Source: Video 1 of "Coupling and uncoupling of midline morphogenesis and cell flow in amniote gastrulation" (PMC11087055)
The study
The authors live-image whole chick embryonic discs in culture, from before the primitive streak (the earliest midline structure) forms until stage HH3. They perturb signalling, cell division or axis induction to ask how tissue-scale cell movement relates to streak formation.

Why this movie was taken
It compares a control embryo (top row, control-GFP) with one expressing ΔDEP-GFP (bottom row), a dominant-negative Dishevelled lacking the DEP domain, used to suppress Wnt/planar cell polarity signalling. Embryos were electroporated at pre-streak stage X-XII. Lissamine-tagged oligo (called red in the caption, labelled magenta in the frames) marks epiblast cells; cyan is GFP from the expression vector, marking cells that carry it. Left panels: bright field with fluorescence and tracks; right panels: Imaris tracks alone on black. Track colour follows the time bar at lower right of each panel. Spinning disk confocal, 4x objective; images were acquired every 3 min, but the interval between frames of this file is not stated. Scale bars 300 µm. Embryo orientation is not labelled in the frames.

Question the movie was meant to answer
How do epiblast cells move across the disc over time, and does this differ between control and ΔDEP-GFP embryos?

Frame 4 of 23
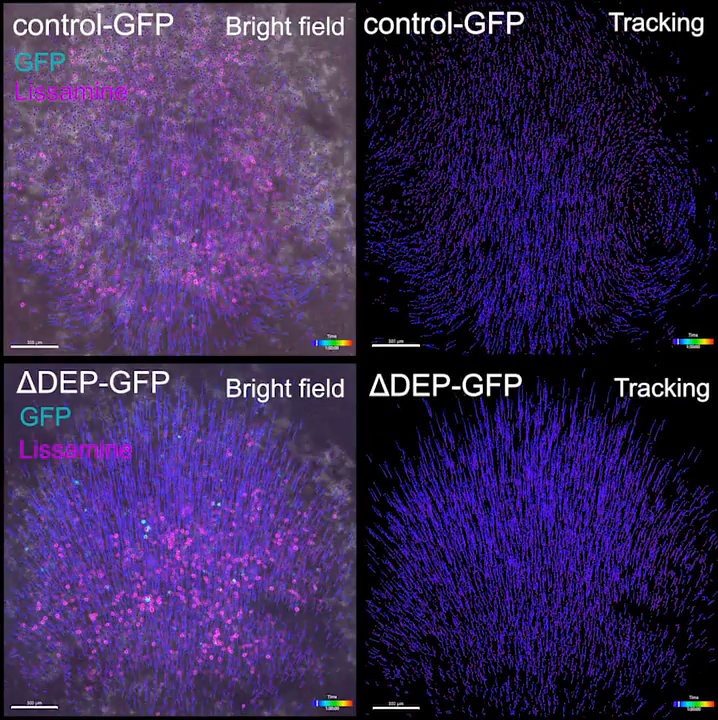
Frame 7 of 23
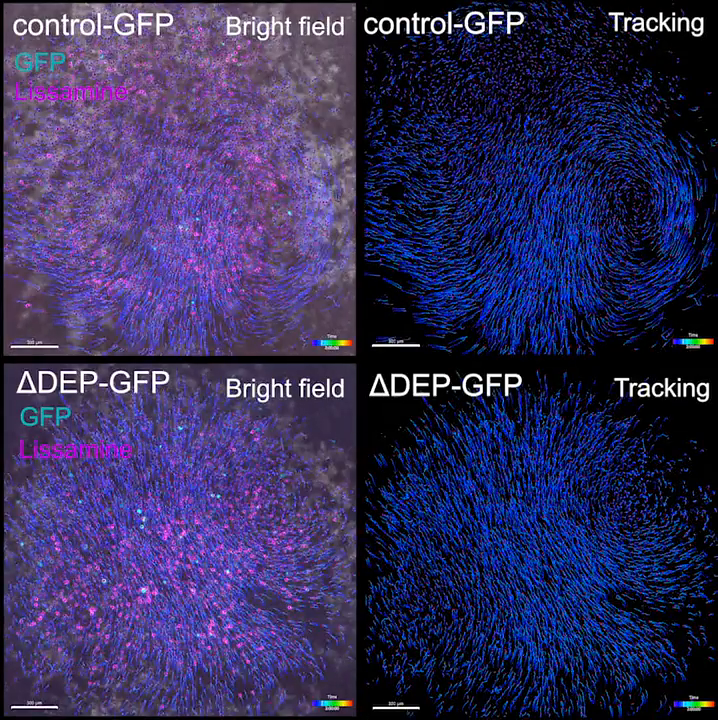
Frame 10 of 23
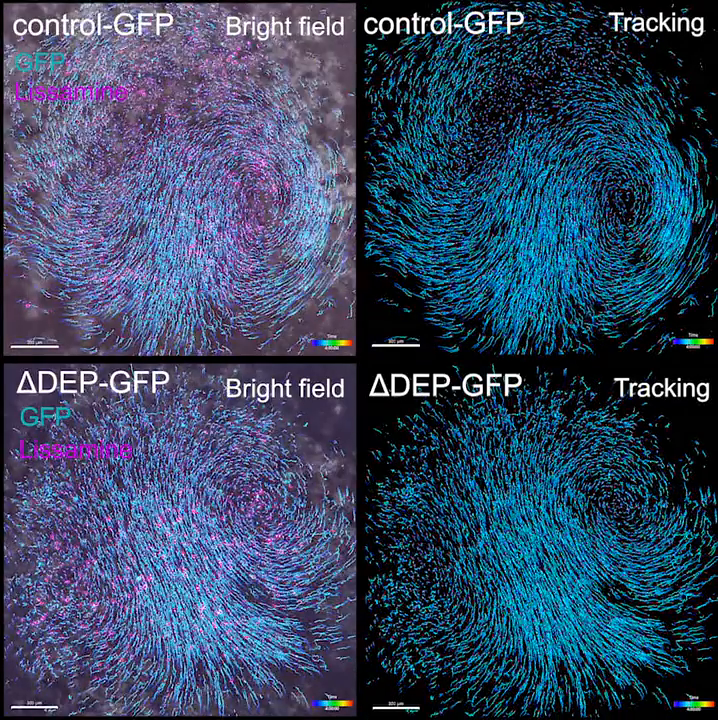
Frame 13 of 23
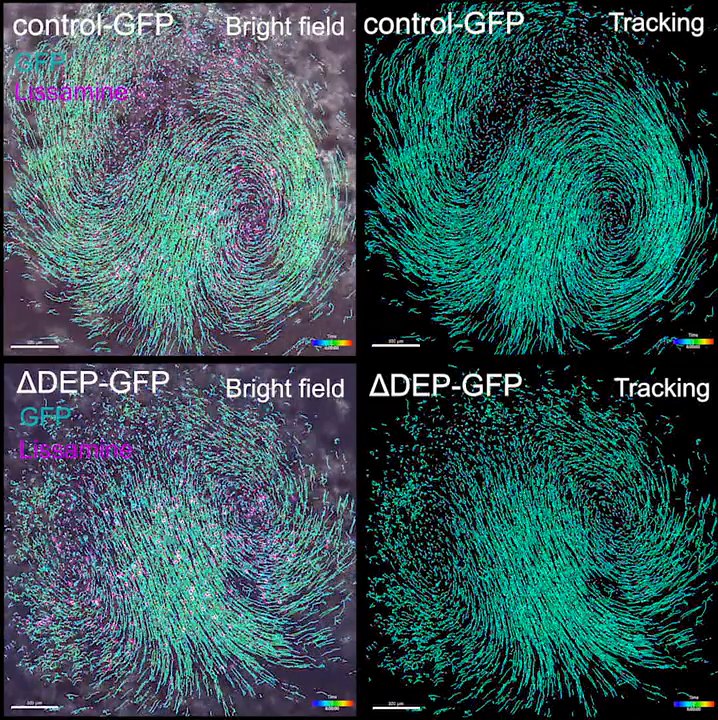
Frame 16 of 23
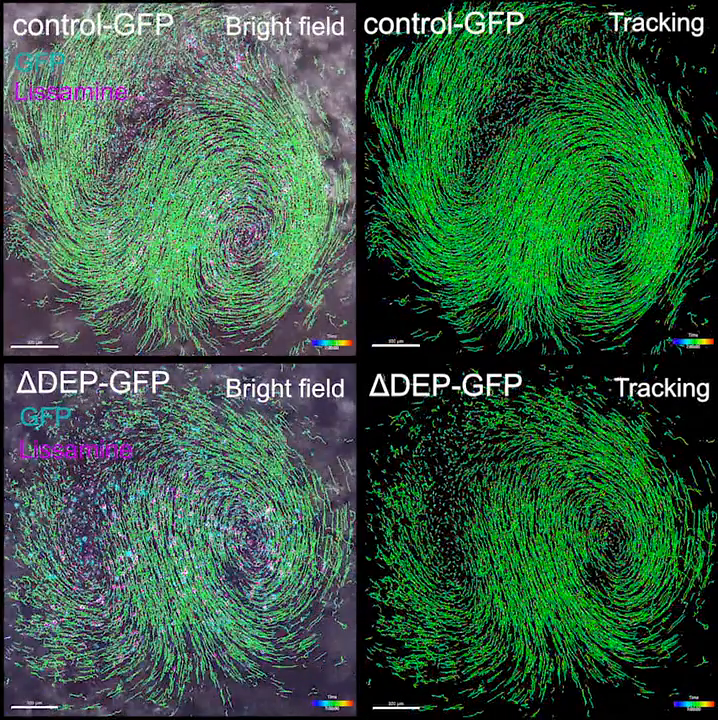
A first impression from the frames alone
One flank's whorl leads by hours in both embryos, and on the same side. In the control, one flank closes a whorl by about frame 4, while the opposite flank only traces an open sweep until about frames 21-22. The ΔDEP disc closes its first whorl on the same side by about frames 9-10 and its second at about frame 22. In between, the flow is almost a single large rotor, with the midline stream bending toward the leading side. This could be a left-right bias in epiblast flow that precedes a visible streak and survives mosaic ΔDEP. Paired whorls are established knowledge and the bias is inference. Orientation is unlabelled and there is one embryo per condition, so tilt, mounting or chance could explain it.

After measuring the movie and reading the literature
Right-hand tissue whirlpool closes first in both embryos
In one normal early chick embryo and one with disturbed Dishevelled signalling, the swirl of cells on the right closes hours before the swirl on the left, but this order holds clearly in only 4 of the 6 embryos that could be compared, so a fixed left-right rule is not shown.

Before the primitive streak appears, the chick epiblast flows as two mirror-image whorls, the polonaise movements. The first reader noted that in this movie one whorl forms long before its partner, on the same side in a control embryo and in one expressing a dominant-negative Dishevelled (ΔDEP).

That is what the tracks show, in 2 of 2 embryos. I scored how completely track orientation follows a closed loop on each flank. In the control, the right flank closes at frame 4 and the left at frame 21. In the ΔDEP embryo the right closes at frames 7-8 and the left at frames 20-21. Each closure exceeds 25 shuffles of its own frame, three of them narrowly, and mirroring the image swaps the sides. The right loop is not steady: its score falls into the null range in ΔDEP frames 10-12. Labelled cells were not in excess on the right.

The movie carries no axes, but Figure 1 labels the leading side right. Its streamlines show the right whorl in the first 1.5 h and a well-formed left whorl only from about 3-4.5 h (ΔDEP) or 4.5-6 h (control). The paper plots this without comment in the passages I retrieved.

A left-right rule in closure order is not shown. Of four other usable embryos, two close right first and two do not, giving 4 of 6 (P = 0.69). The figure supplements agree that the sides vary, and in Video 3's embryo left vorticity appears at least as early. Blind closure times in many embryos, some imaged flipped, are needed and cannot be had from these files.

The support for a real bias comes from elsewhere. The same laboratory reported in 2025 that polonaise flows become right-dominant in four of four controls and four of four mitotically arrested embryos, before Hensen's node exists. So a right bias before the organizer is already known. The match is imperfect: three of those four controls began left-dominant, and right dominance followed only after about 6 h. Our two embryos resemble their fourth control, which is right-dominant throughout.

I favour a real but variable bias (about 50%), with chance variation close behind (about 35%) and oblique position or a clipped field next. The cause is untested.

What is left as new is small: closure order as a readout, and an early right lead in one mosaic ΔDEP embryo. A 2026 review says the link between Wnt/PCP and flow asymmetry is still undetermined, and one embryo does not settle it. The useful next step is to time closure on each flank, blind to side, in the five control and five ΔDEP embryos the paper reports.

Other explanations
1. Chance plus individual variation (about 35%). For: 4 of 6; two embryos share a side half the time by chance; the published controls vary in starting side. Against: published late right dominance in 8 of 8. 
2. Oblique axis or a field clipped on the left (about 11%). For: control whorls lie on a slant (Figure 1-figure supplement 1E,F); the left whorl starts near the panel edge; Video 2 is cropped. Against: both flanks carry similar track signal by frame 10 and the left loop finally closes inside the field. 
3. Electroporation, stage or culture bias (about 3%, untestable here). For: same set-up for both discs; no disc flipping in the Methods parts read. Against: the embryos of Videos 2-4 lie at different angles. 
4. Tracking artefact (under 1%). Against: PIV streamlines in Figure 1 agree, and shuffle and mirror tests pass.

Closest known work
PMC11831138 (Asai et al., PNAS 2025; opened; SI not opened): same laboratory, flow and stage. Same: right-hand bias of polonaise movements before Hensen's node, persisting under mitotic arrest. Differs: speed and vorticity area, not closure order; 3 of 4 controls start left-dominant; right dominance after about 6 h; no Dishevelled perturbation in the parts read. Whether its embryos overlap those of the eLife paper is unknown. 
PMC12975908 (2026 review; passages opened): how far Wnt/PCP shapes flow asymmetry remains to be determined. 
PMC12504268 (2025 perspective; passages opened): cites the 2025 asymmetry, function untested. 
PMC2868022: search abstract only. 
Left as new: closure order as a readout, and a right lead in one mosaic ΔDEP embryo.

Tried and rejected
The circular closure test under-scores the elongated left whorl, so elliptical annuli were used. On Videos 3 and 4 the circular test locked on to a corner feature (303,50) on the right, before frame 66 in Video 3 and throughout Video 4, and cannot date closure; those were judged by eye. PIV on Video 2 gave no stable side bias: control speed R/L 0.94/0.97 at frame 29; aphidicolin 1.41/1.02 at frame 8, reversing to 1.56/1.79 at frame 36. The first null used one control frame, right flank only, so it was repeated on each closure frame and flank. Frame interval unreadable.

